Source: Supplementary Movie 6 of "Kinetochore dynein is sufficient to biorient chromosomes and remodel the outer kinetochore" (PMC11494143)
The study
The authors use the one-cell C. elegans embryo to ask what each microtubule-directed activity on mitotic chromosomes (the Ndc80 module, kinetochore dynein and the chromokinesin KLP-19) can do alone. They remove the others by RNAi or mutation and film the chromosomes in the spindle. C. elegans chromosomes are holocentric: each sister's kinetochore is a line along the chromosome's length.

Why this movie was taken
It follows one chromosome when kinetochore dynein is the only one of the three left active (ndc-80 + klp-19 RNAi, with a transgene for an NDC80 mutant that cannot dock onto microtubules). Top: DHC-1::GFP, the dynein heavy chain tagged at its own gene. Bottom: mCherry::H2b, marking the chromosome, same field. Each frame is a maximum projection of 7 planes 1 µm apart, spinning-disk confocal. The methods give 3 s between frames for this type of imaging; playback is 18 times real time. No clock or scale is stated for the movie; the spindle axis is probably horizontal, as in the paper's figures.

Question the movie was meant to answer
How do the dynein signal at the two sister kinetochores and the chromosome's position and angle behave over time, and are they related?

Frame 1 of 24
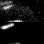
Each mitotic chromosome in this one-cell embryo carries two sister kinetochores, which run as lines along opposite long faces because the chromosome is holocentric. Normally, kinetochore dynein captures microtubules early and walks toward their minus ends at the poles. Ndc80 then makes end-on attachments that hold the sisters to opposite poles, and KLP-19 is thought to push chromosome arms away from the poles. Here Ndc80 docking and KLP-19 are disabled, so dynein is the main motor left on the chromosome. The mutant NDC80 presumably keeps the kinetochore intact enough to recruit it. The test is whether dynein on each sister predicts where the chromosome moves and how it turns.

At the start, dynein is loaded on both sisters, as DHC-1 forms two roughly parallel bands flanking the H2b-marked rod. The load is unequal: one band is compact and bright, while the sister nearer the top edge is dimmer and more diffuse, though projection could exaggerate this. The chromosome lies about 20° from the presumed spindle axis, so its sisters face sideways rather than toward opposite poles, unlike a bioriented chromosome. A second dynein-rich chromosome is cut off at the lower edge. The faint, round-edged DHC-1 haze is probably dynein in the spindle region. One frame cannot show motion.

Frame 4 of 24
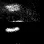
The chromosome starts to move and turn while both sisters carry dynein, but the turn is not yet toward biorientation. Over about 9 s the H2b-marked rod first sinks toward its neighbour, then slides roughly two-fifths of its length along the presumed spindle axis, almost all in the last step. DHC-1 is already about a quarter of a length ahead of H2b one step earlier, so the slide probably began sooner and only looks sudden because H2b is captured slightly before DHC-1. The neighbour's DHC-1 shifts much less along the axis, so most of the slide belongs to this chromosome; the sideways drift may be partly shared.

The rod also turns from about 20° to under 10° from the axis, away from the perpendicular pose of a bioriented chromosome. Its leading end tilts up slightly, perhaps from uneven forces along the holocentric kinetochore.

Meanwhile the two unequal DHC-1 bands close to about half their spacing, merge into a mottled patch, then begin to separate again with nearly equal strength. That favours a roll of the chromosome about its long axis, so its sisters overlap in projection, although the dimmer sister may also have gained dynein. A side-lying chromosome sliding along microtubules by dynein would fit, but poles and microtubules are unmarked, so the mover and poleward motion remain guesses.

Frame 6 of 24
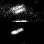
The chromosome undoes its earlier turn before it slides, so its rotation is not steadily progressing toward either alignment or biorientation. The H2b rod swings from under 10° back to about 20° in the first 3 s with little travel, then moves roughly a third of its length along the presumed axis. The neighbour's dynein shifts about half as far in that second step, so part of the slide may be shared spindle movement or drift, while the rest is this chromosome's own.

The DHC-1 patch meanwhile resolves into two bright bands parallel to the tilted rod, first as uneven patches along each sister, then as nearly continuous lines. Both sisters therefore retain substantial dynein, in almost equal amounts. The sharper separation favours rolling or altered projection over lasting loss from one sister. The neighbour also brightens, so the overall rise need not mean new recruitment. Opposed pulls at different points along the sisters could produce the swing, but that is a guess.

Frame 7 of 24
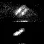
The chromosome keeps turning the same way, now toward the bioriented pose, so the swing back in the last interval looks like the start of a sustained turn rather than a wobble. The H2b rod steepens from just over 20° to about 30°, and the DHC-1 bands turn further, to about 45°, so the sisters begin to face opposite ends of the presumed spindle axis. The mismatch probably means that the channels were captured at slightly different moments of a fast turn. The DHC-1 pair also slides about a quarter of a chromosome length along the axis. The neighbour's dynein may shift about half that, so the slide may be partly shared, but it does not tilt, so the rotation belongs to this chromosome.

Dynein stays on both sisters at similar spacing, but their near-equality ends: the upper sister now carries the longer, brighter line, while the other falls to about four-fifths of it and is concentrated toward its lower end. Opposite poleward pulls at those offset sites could twist the chromosome this way, though that is a guess, as DHC-1 reports motor amount, not force, and tilt could alter the projection.

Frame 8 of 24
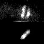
The chromosome is now turning quickly into a near-bioriented pose and moving along the spindle as it does so, so dynein without Ndc80 docking or KLP-19 can coexist with a large turn toward biorientation. In about 3 s the DHC-1 lines steepen from about 45° to 75-80°, leaving the sisters facing nearly opposite ends of the presumed axis, while the H2b rod goes from 30° to about 45°. H2b again lags, fitting the earlier idea that its image is taken slightly before DHC-1 during a fast turn.

The H2b rod also travels about half its length along the axis and the DHC-1 pair about a third, whereas the neighbour's dynein only dims and redistributes, so this slide is mostly the chromosome's own.

Dynein becomes less even: the sister on the leading side stays bright toward its lower half but fades toward its upper end, and now carries about two-thirds as much as the long line on the trailing sister. Sister spacing rises by about a fifth, which a roll into the image plane could explain, so it does not establish rising tension. Probably each sister is engaging microtubules from a different pole, with a temporary imbalance driving the slide, but the microtubules are unseen.

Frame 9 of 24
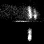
The chromosome completes its turn into a bioriented-looking pose, with its sisters facing opposite ends of the presumed spindle axis. The H2b rod swings from about 45° to perpendicular in 3 s, while the DHC-1 lines tip a few degrees past it. The DHC-1 turn of about 15-20° is smaller than the previous one, so rotation may be nearing its end. In the study's blank-slate movie, where all three activities are removed, chromosomes instead end up lying along the spindle axis, so dynein is the likely source of this turn.

Sliding continues, however. The DHC-1 pair moves about another half chromosome length in the same direction, while the neighbour shifts little. H2b trails, lying almost beneath the rear sister, which again fits slightly earlier capture.

The leading sister is down to about half the dynein of the trailing one and is concentrated toward its lower end, while the trailing line stays long and bright. More dynein therefore does not simply predict direction. Perhaps fewer motors are engaged on the trailing side, or the leading sister's motors are walking off poleward, like the dynein-driven removal of checkpoint proteins in human and fly cells (PMC5818066). Sister spacing barely changes, so stretch remains unproven.

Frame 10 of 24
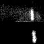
The leading sister now loses nearly all its remaining kinetochore dynein, falling from about half of the trailing sister's amount to about a tenth, while the trailing sister keeps a full line. The leading DHC-1 line gives way to a faint, scattered patch at and just ahead of where it should lie. The patch may include motors that walked off poleward, though detachment into the cytoplasm or spindle-region haze could look similar. Stripping fits, but poleward streaming of dynein was not seen in control worm embryos; on monopolar spindles there, dynein sits only on the sister facing away from the pole, without microtubules (PMC5818066), so attachment itself may release it. The remaining line lies on the trailing side of the H2b rod, which argues against two sisters merged in projection. Because the trailing sister of the same chromosome stays bright, bleaching cannot explain the loss.

The trailing DHC-1 line advances only about one-sixth of a chromosome length, against about half before, so the slide slows as the leading motors disappear. H2b has nearly caught up, and both markers now sit a few degrees past perpendicular, so rotation pauses. Loss of pull on the leading side could explain the braking; if so, the trailing sister might next reverse the movement. Crowding near the tapering end of the spindle haze could also slow it.

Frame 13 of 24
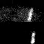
The chromosome begins to move back toward the sister that kept its dynein, but only weakly. The DHC-1 line stays nearly in place at first, then retreats about one-seventh of a chromosome length, mostly in the last 3 s, with H2b following less far. This fits a pull from the loaded sister now that the other is bare. The stripped sister regains no distinct line, and the patch ahead fades into haze. The neighbour has dimmed at the edge, so it can no longer rule out shared spindle drift.

Rotation resumes: the dynein line tips to about 15° past perpendicular, then swings back through it to a similar tilt the other way, with H2b trailing. During this reversal the line turns dimmer and patchy, mainly toward its upper end, then brightens again, while the richer lower half leads the retreat. Uneven pulling along one holocentric kinetochore could therefore steer the rod. The brief dimming does not amount to loss from this sister, and tilt out of plane or the nearby edge of the field could account for it.

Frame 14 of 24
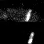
The weak reversal speeds up: the whole chromosome now moves back toward the side of the sister that kept its dynein. In 3 s the DHC-1 line and the H2b rod each move about one-sixth of a chromosome length, with dynein still in front and almost unchanged spacing between them. The stripped sister shows no recovered line, so motion follows the side that retains motors, as expected if they pull. The diffuse dynein farther ahead is too faint and uneven to rule out a contribution from spindle drift.

The lower end still leads: the dynein line tilts to about 20° from perpendicular, and H2b follows from about 6° to 16°. Dynein is continuous and bright along the middle and lower line, as far as the edge of the field allows, with only a dimmer knob at the upper end. That fits stronger pull low on the holocentric kinetochore, although force is not measured.

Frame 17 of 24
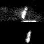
The return toward the dynein-bearing sister comes in bursts rather than as a steady haul. For about 6 s the chromosome mostly pivots: the DHC-1 line tilts from about 20° to 30-35° off perpendicular, then returns to about 15°, with H2b following later, while neither travels far. In the last 3 s the dynein line jumps about two-fifths of a chromosome length toward its own side, and H2b follows about half as far. The wider gap between them probably reflects H2b's earlier capture, not necessarily stretch.

A neighbour's dynein, probably that of the same chromosome, returns at the edge as both shift sideways, suggesting shared drift in that direction. Dynein stays strong on the leading sister, with a brighter upper knob and a faint halo on its leading side during the jump, which motion during the image stack could smear. The stripped sister regains no clear line. One-sided dynein thus matches direction but not timing; intermittent microtubule engagement may gate the pull.

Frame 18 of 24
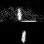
The chromosome now runs broadside toward the sister that kept its dynein, extending the burst from the last interval rather than pausing again. In about 3 s the DHC-1 line and the H2b rod each move roughly two-fifths of a chromosome length along the presumed spindle axis. The neighbour's dynein dims but hardly shifts along the axis, so this run is mainly the chromosome's own, as expected if the retained motors haul it.

The wide gap between dynein and H2b persists, as expected if H2b is captured slightly earlier during continued fast movement; it does not show growing stretch.

The dynein line swings from about 15° to nearly perpendicular, with H2b following to about 6°, so the upper part has caught up with the lower. Pull is probably now shared more evenly along the holocentric kinetochore, even though dynein remains richer in its lower half. The opposite sister still has no distinct dynein line, so this bioriented-looking pose probably reflects one-sided pulling, not balanced biorientation.

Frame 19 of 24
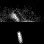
The chromosome keeps running toward its dynein-bearing sister, but its upper end now leads. The DHC-1 line and H2b rod each advance about one-third of a chromosome length, while the neighbour hardly shifts axially. The line swings from near perpendicular to about 30-40° off it, and H2b, captured earlier, reaches about 12°. The perpendicular pose was therefore a passing moment in a swing, not a settled state.

Dynein also loses its compact outline: the line dims by about a quarter, and a diffuse cloud spreads ahead of its upper half, where the chromosome leads. Motors may be starting to walk off toward the pole, as suggested for the other sister around frame 10. The neighbour dims too, so focus or tilt could contribute, although neither readily explains a cloud on the leading side only.

A faint line now runs parallel to the bright one behind the chromosome, at the normal sister spacing and across a dark gap where the chromatin lies. It is only about a fifth as strong as a full line but stands clear of the haze, so the stripped sister is probably regaining some dynein.

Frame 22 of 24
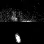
The leading sister now loses most of its dynein, and the run along the axis stalls. This strengthens frame 19's stripping idea, with loss beginning where its cloud appeared: the upper DHC-1 line fades first, with a detached patch ahead, leaving a shorter, bright lower segment. Nearly half the remaining signal goes in the first 3 s, and by the end only a dim, spread patch and faint wisps remain. The neighbour brightens during the first 6 s, so bleaching is unlikely; it and the haze dim in the last step, so focus may add to the final drop. Motors released into the cytoplasm are hard to distinguish from motors walking poleward.

H2b advances about one-fifth of a chromosome length in the first 3 s, mostly catching up with dynein, and shifts sideways as far; it then stays nearly put. It tilts to about 30° off perpendicular, then eases back to about 20°. The rod looks shorter and thicker at the end, so it probably tips out of plane, which could add to the dimming.

Loss of motors therefore accompanies braking on this side too. On the opposite sister the faint line is lost in the haze at first, then returns at the usual spacing, so partial reloading there is likely but weak.

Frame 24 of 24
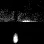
The sister that had led the return finishes losing its dynein, leaving both sisters weakly and almost equally loaded. At 3 s, its DHC-1 still forms a faint upper patch and a brighter lower spot; by 6 s both are gone. Two faint arcs remain, about one normal sister spacing apart, with the H2b rod between them in a dark gap that even the haze does not enter. A dim spread lies farther ahead, perhaps including released motors. The neighbour's dynein brightens, arguing against bleaching.

H2b barely moves for 3 s, then slides about one-fifth of its foreshortened length the same way and swings from about 20° off to perpendicular. The neighbour shifts little in that step. Remaining weak motors, or relaxation as uneven pull disappears, could explain this.

The opposite sister's faint line persists and is continuous, roughly a fifth as strong as a full line, which suggests early or limited reloading. Overall, one-sided dynein matches the reversal's direction, but not the timing of every movement; this near-symmetric pose does not demonstrate stable biorientation.

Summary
Dynein walks toward microtubule minus ends, so a sister carrying engaged motors should pull its chromosome toward a pole. At 0 s both sisters are loaded and the chromosome lies about 20° from the presumed spindle axis. It wavers, then between about 15 and 24 s turns into a bioriented-looking pose while sliding along the axis. The leading sister fades as it turns: the sisters are nearly equal at 15 s, but it has about half the other's dynein at 24 s and a tenth at 27 s, when the slide slows sharply. The other sister keeps its line. From about 36 s the chromosome reverses toward that side, pivoting from 39 to 45 s and running fastest from about 45 to 54 s. It retraces about one and a half chromosome lengths. That sister's dynein becomes diffuse around 54 s and is mostly gone by 63 s, while a weak line reappears on the stripped sister; after a pause, the chromosome makes one more short slide. At 69 s it stands perpendicular between two faint DHC-1 arcs. General bleaching is unlikely, because one sister stayed bright as the other was lost and a neighbour is bright late on. Probably motors leave the kinetochore as it engages microtubules, perhaps walking poleward, but microtubules and poles are unseen.

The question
The movie answers it partly. Dynein and movement are related: with two loaded sisters the chromosome turns to face its sisters along the axis (frames 7–9), loss from the leading sister coincides with braking (frame 10), and the chromosome then moves toward the sister retaining dynein (frames 13–19) until that sister is depleted too (frame 22). The neighbour stays in place during the fastest part of that return (frames 17–19); the earlier, weaker part could include spindle drift. Amount alone is a poor predictor: the outward slide continued toward the weaker sister (frame 9), strong dynein accompanied little travel (frames 14–16), and a slide followed depletion (frame 24). Angle is also related but not decisive: each sister's main loss comes at or just after a perpendicular pose (frames 9–10 and 18–20), yet the line passed through perpendicular near frame 12 with only a brief dimming. Angles are blurred by projection and channel delay. One chromosome cannot establish cause, but the study's other movies support the turn: with all three activities removed (Movie 2) chromosomes end up lying along the axis, whereas with dynein alone (Movie 5) most end up perpendicular to it, scattered rather than gathered in a plate.

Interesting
1. The stripped sister shows no line above the haze for most of the 27 s after its loss; a weak one, about a fifth of full strength, then appears (frame 19) and recurs to the end. Stripping may also remove dynein's recruiters, such as RZZ–Spindly. The slow, partial return is fairly sure; the mechanism is a guess. Film tagged ROD-1 or SPDL-1 with dynein, and photobleach one sister to measure reloading.

2. Dynein is often uneven along one sister, and the end that leads changes during pivots. The holocentric kinetochore may act as many independently pulling sites that steer the chromosome. Confidence is moderate to low, since tilt also changes intensity. Fast 3D imaging, or laser removal of microtubules near one end, would test this.

3. Dynein loss is specific to one sister at a time, so the attachment state of each kinetochore may trigger it. On monopolar spindles in other worm embryos dynein accumulates only on the sister without microtubules, although poleward streaming of dynein was not seen in controls (PMC5818066). Confidence is moderate. Image whole spindles with labelled microtubules, and ask whether depolymerising them prevents the loss.

